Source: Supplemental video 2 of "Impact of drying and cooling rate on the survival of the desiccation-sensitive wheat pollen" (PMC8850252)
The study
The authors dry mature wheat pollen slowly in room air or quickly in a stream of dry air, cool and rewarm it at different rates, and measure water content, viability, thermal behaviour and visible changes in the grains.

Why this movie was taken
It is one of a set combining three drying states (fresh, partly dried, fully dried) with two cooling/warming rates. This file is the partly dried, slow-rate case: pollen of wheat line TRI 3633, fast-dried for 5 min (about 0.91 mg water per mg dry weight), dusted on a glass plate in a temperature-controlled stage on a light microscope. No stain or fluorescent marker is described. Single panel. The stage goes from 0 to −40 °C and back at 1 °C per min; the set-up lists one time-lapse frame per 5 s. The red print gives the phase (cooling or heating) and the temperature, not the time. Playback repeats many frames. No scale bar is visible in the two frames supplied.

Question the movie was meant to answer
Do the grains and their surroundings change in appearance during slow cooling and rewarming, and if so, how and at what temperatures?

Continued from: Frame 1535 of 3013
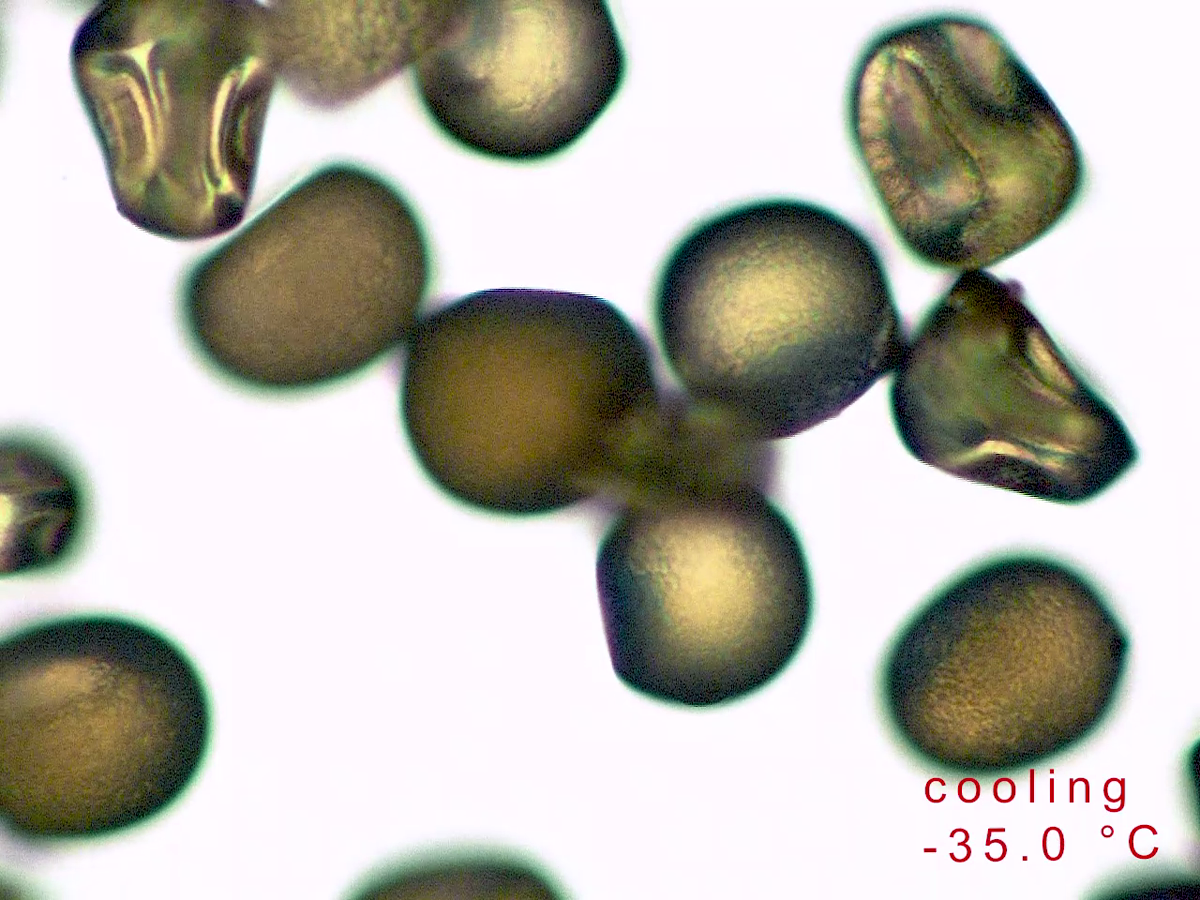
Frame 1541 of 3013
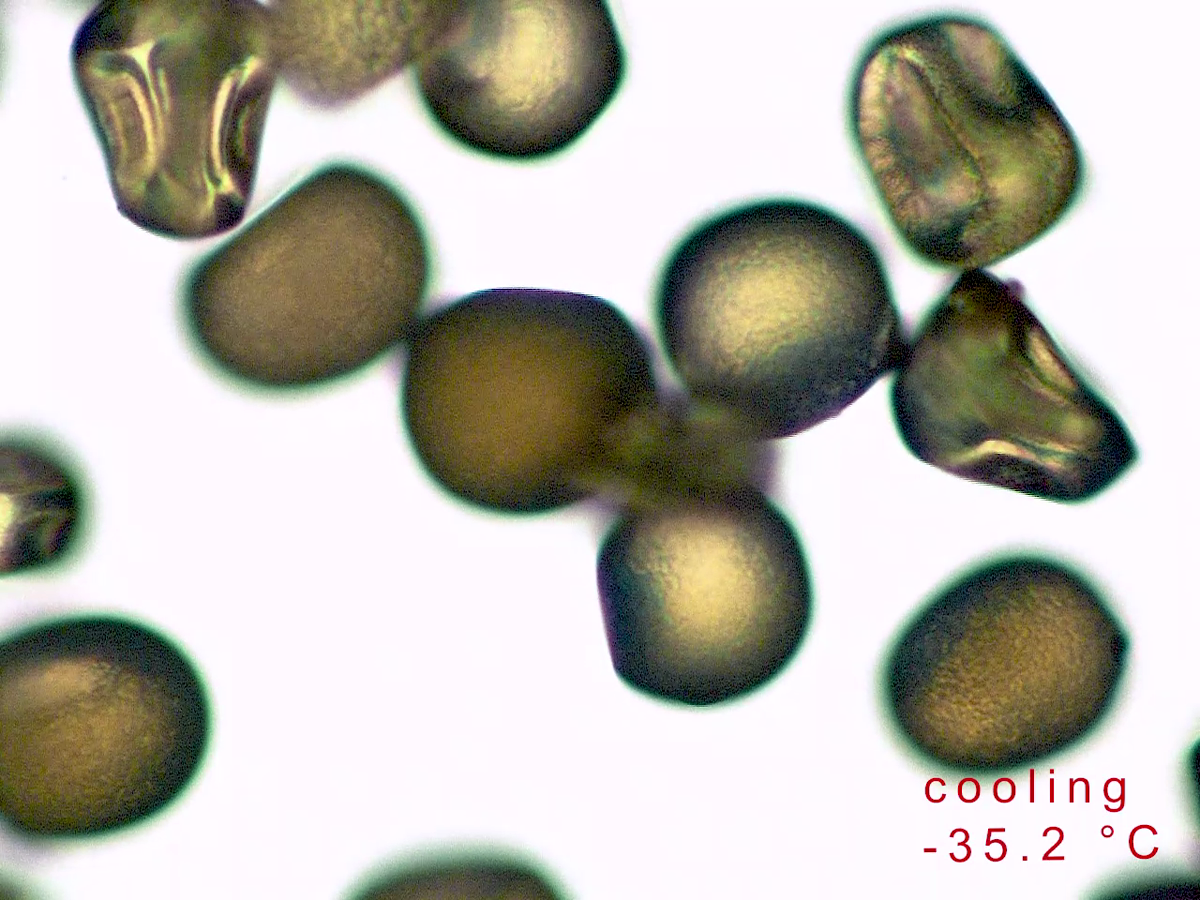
No further grain freezes between −35.0 and −35.2 °C, about 12 seconds at the stated rate. The three bright plump grains keep their pale, granular centres and wrinkles, so their water is probably still supercooled, or they have too little freezable water to darken. The grains that have darkened keep steady outlines. Any further change in their ice is too small to see in so short a time, which does not show that crystallisation is complete.

Two of the bright grains sit against the same out-of-focus body that overlaps the frozen faceted grain, yet neither has darkened more than a minute after that grain froze. If these bodies really touch, their walls, and the lack of a continuous liquid bridge, probably block ice from spreading. Such a short quiet interval is also what scattered, independent nucleation would give, so it does not show that these grains will escape freezing.

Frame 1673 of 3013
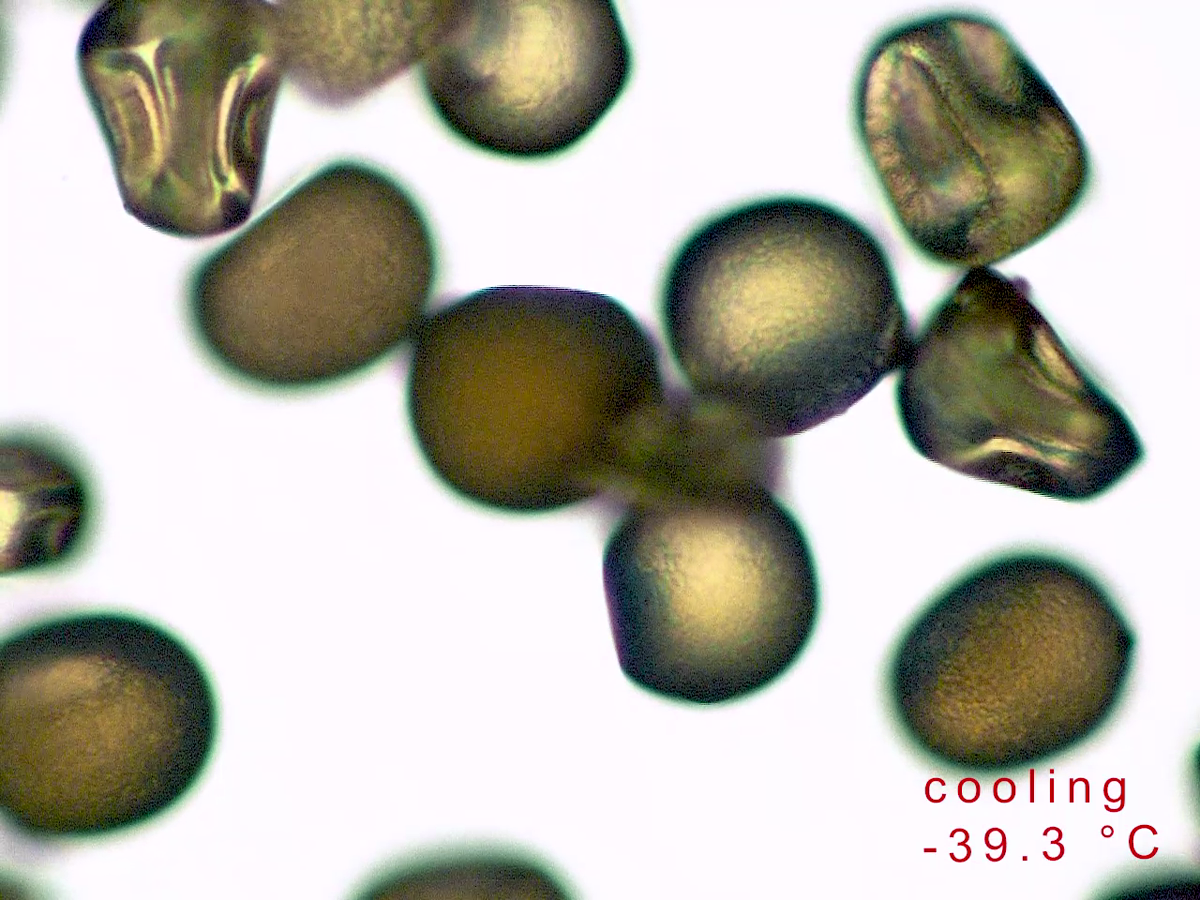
The ice in the frozen grains probably keeps building or rearranging as the stage cools from −35.2 to −39.3 °C, about four minutes at the stated rate. The faceted grain loses about a fifth of its remaining transmitted light, the isolated grain about a tenth, and the other two fully visible ones about 5%, with steady outlines. Leftover water freezing as the stage cools, or crystals rearranging to scatter more light, could do this. The three bright plump grains do not follow, so lamp dimming is unlikely, and no new grain freezes.

The freezing events fell within about 2.5 °C, yet over 5 °C of further cooling has added none. That weakens the idea of one population freezing at random, although so few grains cannot settle it. More likely, the bright grains dried further or lack the nucleators that acted in the others. They have also passed −38 °C, near which even nucleator-free pure water freezes, so any remaining liquid is probably solute-rich enough to have a lower limit, and viscous enough to slow crystal growth. They could instead hold little freezable water, or ice too fine to see. Melting during rewarming should show whether the darkening was ice.

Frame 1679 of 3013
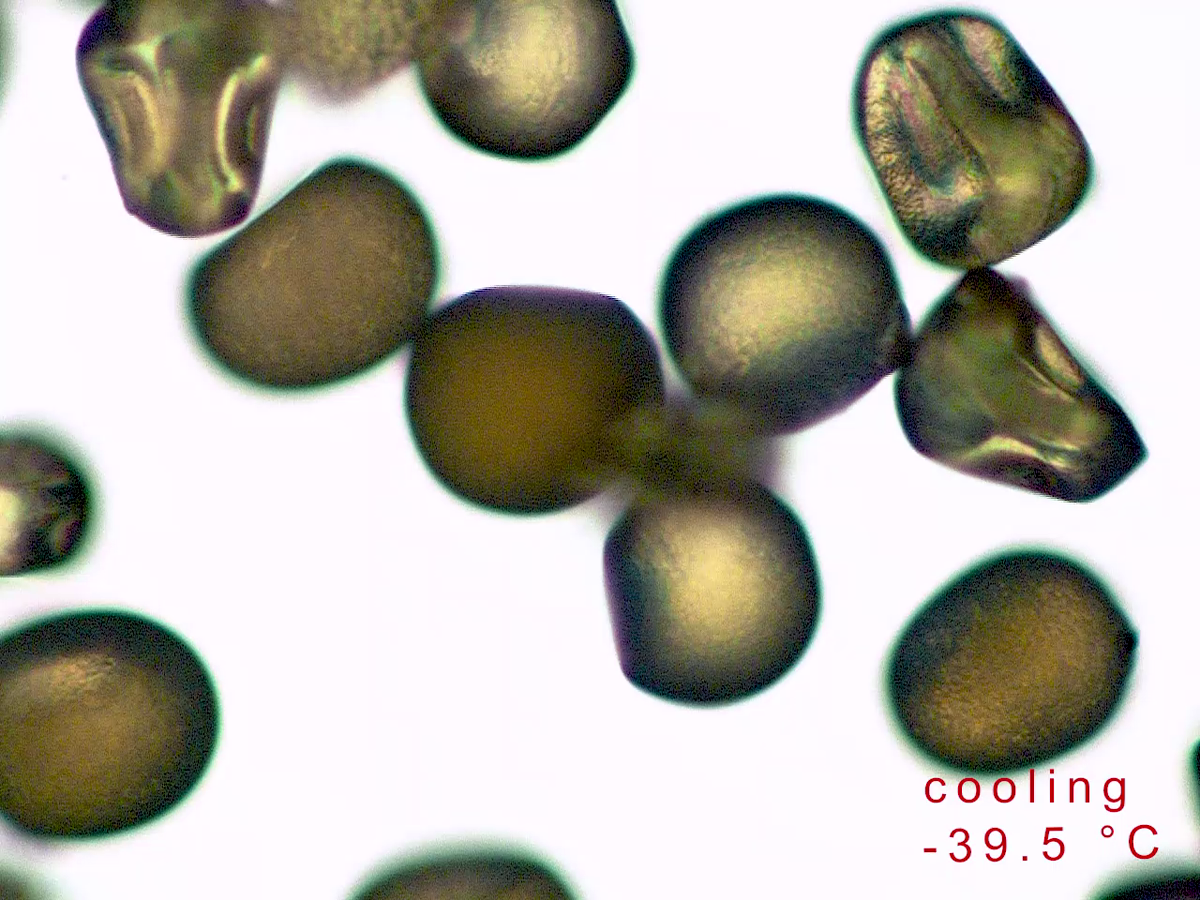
No further grain freezes between −39.3 and −39.5 °C, about 12 seconds at the stated rate. The three bright plump grains keep their pale centres, and the frozen grains stay dark. All outlines widen by a few percent around fixed centres, and a folded grain shows finer wall texture along one side. This is almost certainly refocusing: plump, frozen and folded grains would not all swell alike within seconds at this temperature, with no liquid around them to take up.

The focal change is useful, because the frozen grains stay dark at a different depth. Their light loss is therefore not a surface or focus effect, which fits ice scattering light through the interior. It also shows that focus alone can change apparent outline size by a few percent, so differences that small cannot be used to judge water loss. Facets and dimples, which change shape rather than size, are less affected.

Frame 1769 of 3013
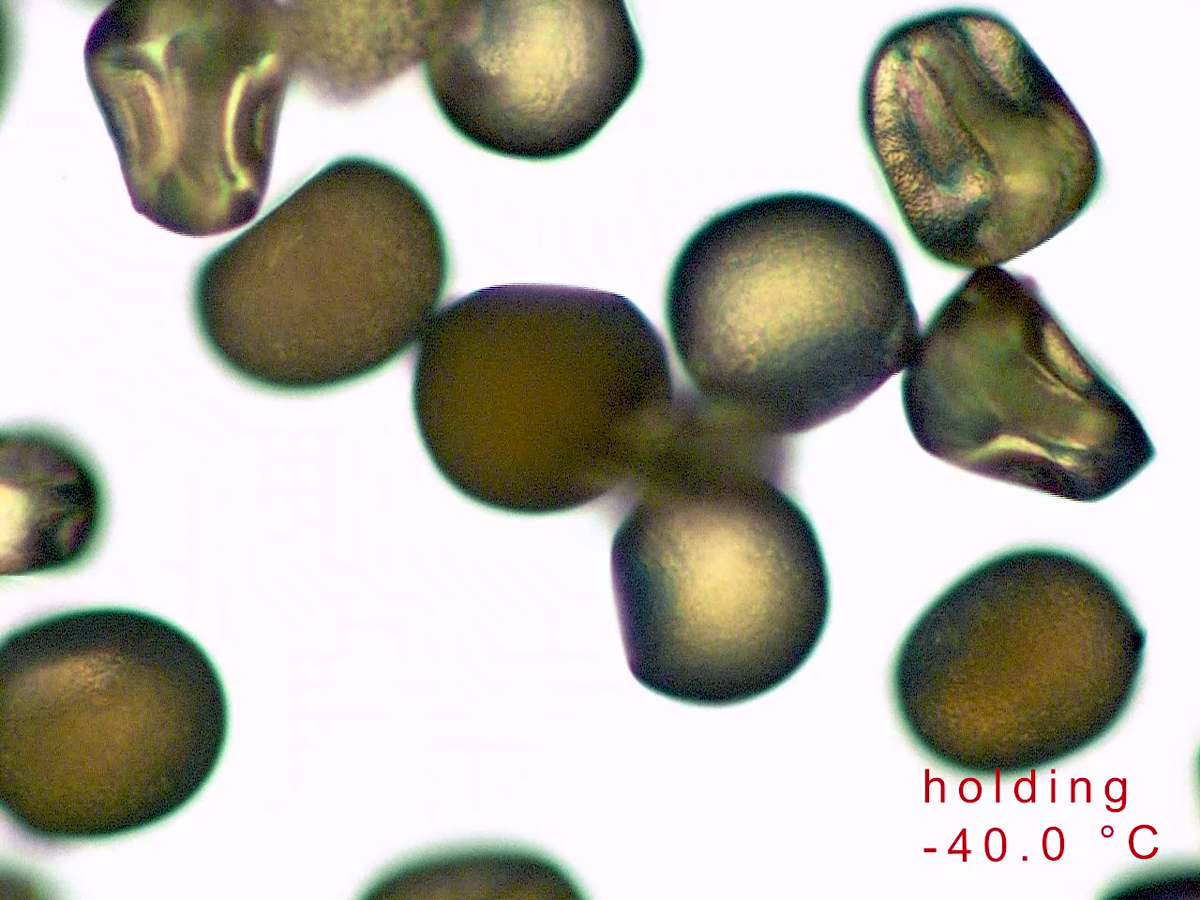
The ice inside the frozen grains probably goes on changing as the stage reaches and holds −40.0 °C. Over about three minutes, if playback keeps its earlier pace, the faceted grain loses about a quarter of its remaining transmitted light, the isolated grain about a fifth, and the other two fully visible frozen grains about a tenth. The bright plump and folded grains do not follow, so neither lamp nor focus is a likely cause. Because dimming continues at constant temperature, it does not need further cooling. Leftover water may be freezing slowly from a viscous remainder, or crystals may be growing to sizes that scatter more light.

The hold separates time from temperature. Nucleation is partly a matter of chance, so a supercooled grain could still freeze while waiting, yet none darkens suddenly. With only three candidates this is modest support for the bright grains having little freezable water, or liquid too concentrated and viscous to crystallise readily; ice too fine to scatter much light remains possible. All grains shift together, so this is drift rather than movement or shrinkage.

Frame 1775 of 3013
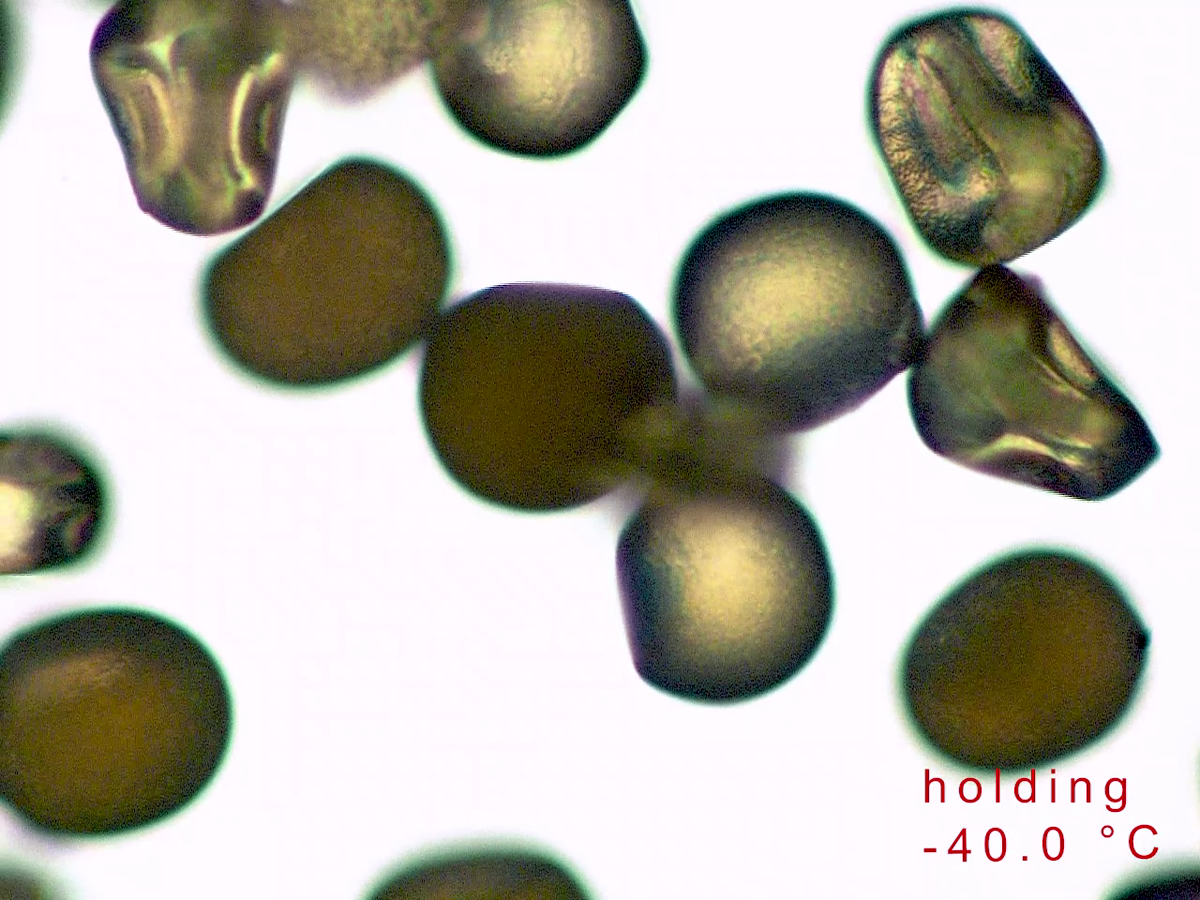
The frozen grains darken sharply between two moments of the −40.0 °C hold, each fully visible one losing about a quarter of its remaining transmitted light and becoming more even inside. The three bright plump grains keep their pale centres to within 1%, and the folded grains keep their creases, so a dimmer lamp or a focus change is unlikely. The whole field also jumps together by more than ten times its usual drift. Part of the hold, probably two to three minutes judging by the drift, therefore seems to have been cut here, and the jump in darkness is probably the steady fading compressed rather than a sudden event.

The ice thus probably kept changing through the hidden stretch. Leftover unfrozen water may be adding to it, or very fine crystals may be growing to sizes that scatter more light; either could happen slowly in a viscous, solute-rich remainder. The bright grains' lack of response over this longer wait strengthens the case for little freezable water, or liquid too concentrated to crystallise readily.

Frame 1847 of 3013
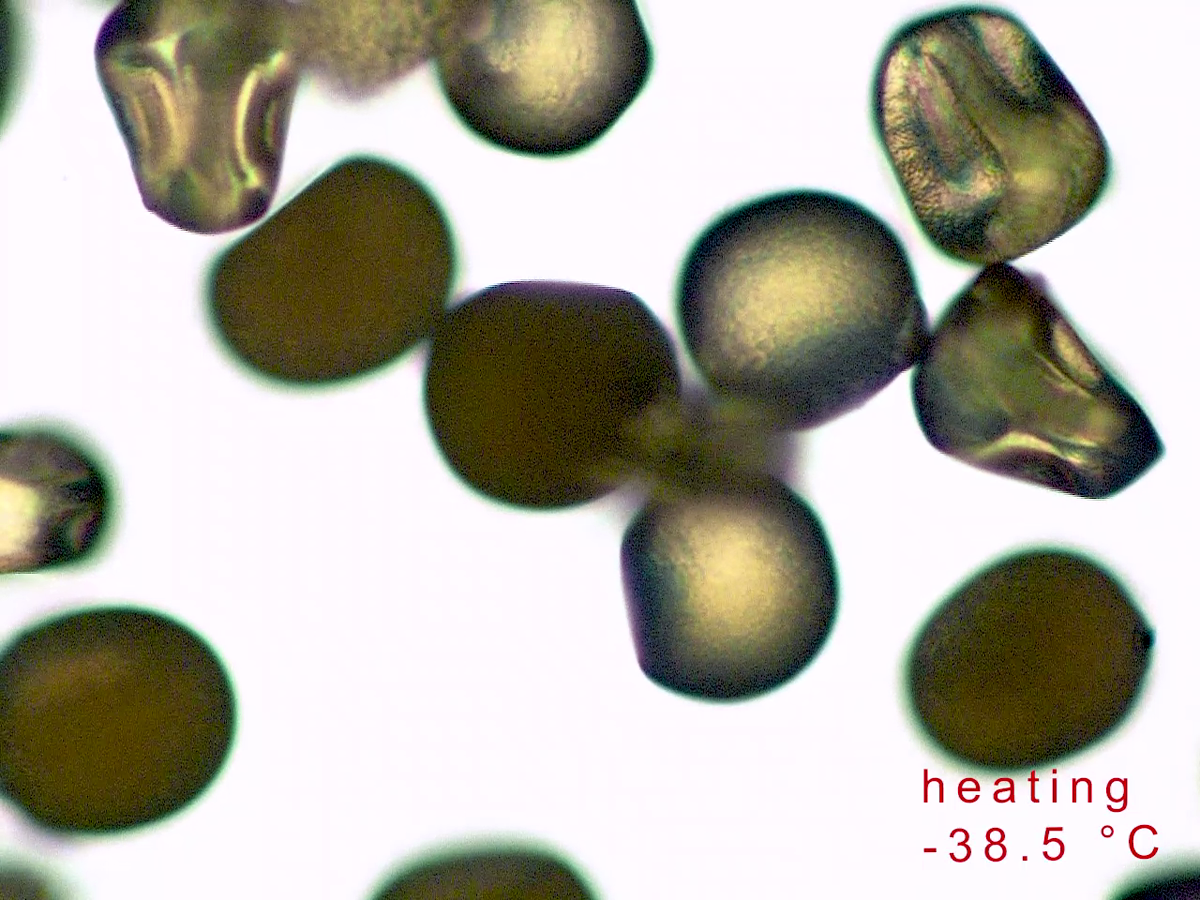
The ice inside the frozen grains probably keeps reorganising through the end of the hold and the first 1.5 °C of rewarming, about two and a half minutes at the earlier pace. The frozen grains darken gradually and become more even inside, most clearly the first to freeze, the flat-faced grain and the isolated one, while their outlines hold. The bright plump grains and folded grains do not follow, so lamp dimming is unlikely.

The darkening began before heating, so warming did not start it. Fine crystals may be coarsening to sizes that scatter more light, or leftover water may still be freezing; small gas pockets or cracks could also contribute. No grain clears, as expected so far below melting, and no bright grain freezes as warming begins.

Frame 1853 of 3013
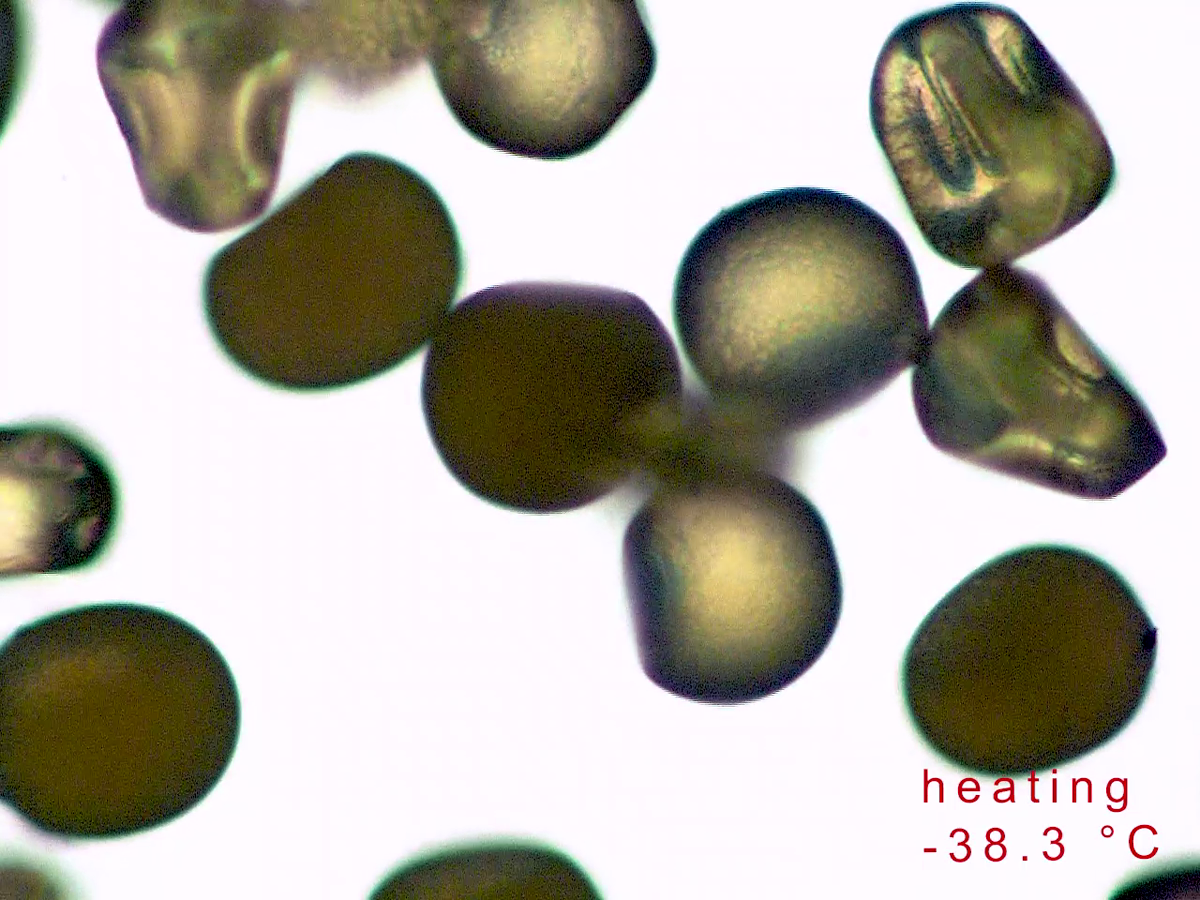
The grains show no real response as they warm from −38.5 to −38.3 °C, about 12 seconds at the stated rate. The four frozen grains stay dark and even, the three bright plump grains keep their pale centres, and no grain clears or newly darkens. Plump, frozen and folded outlines all widen slightly, while different creases sharpen or blur in the folded grains. This points to refocusing, since there is no liquid for the grains to absorb and such fast, shared swelling is implausible at this temperature.

The frozen grains look equally dark at the new focal depth, so their gradual darkening is unlikely to be focus drift alone and probably reflects more light scattering inside. Ice remaining here is expected: warming by a fraction of a degree leaves it far below its melting point. Any further coarsening or added freezing is too small to see over this interval.

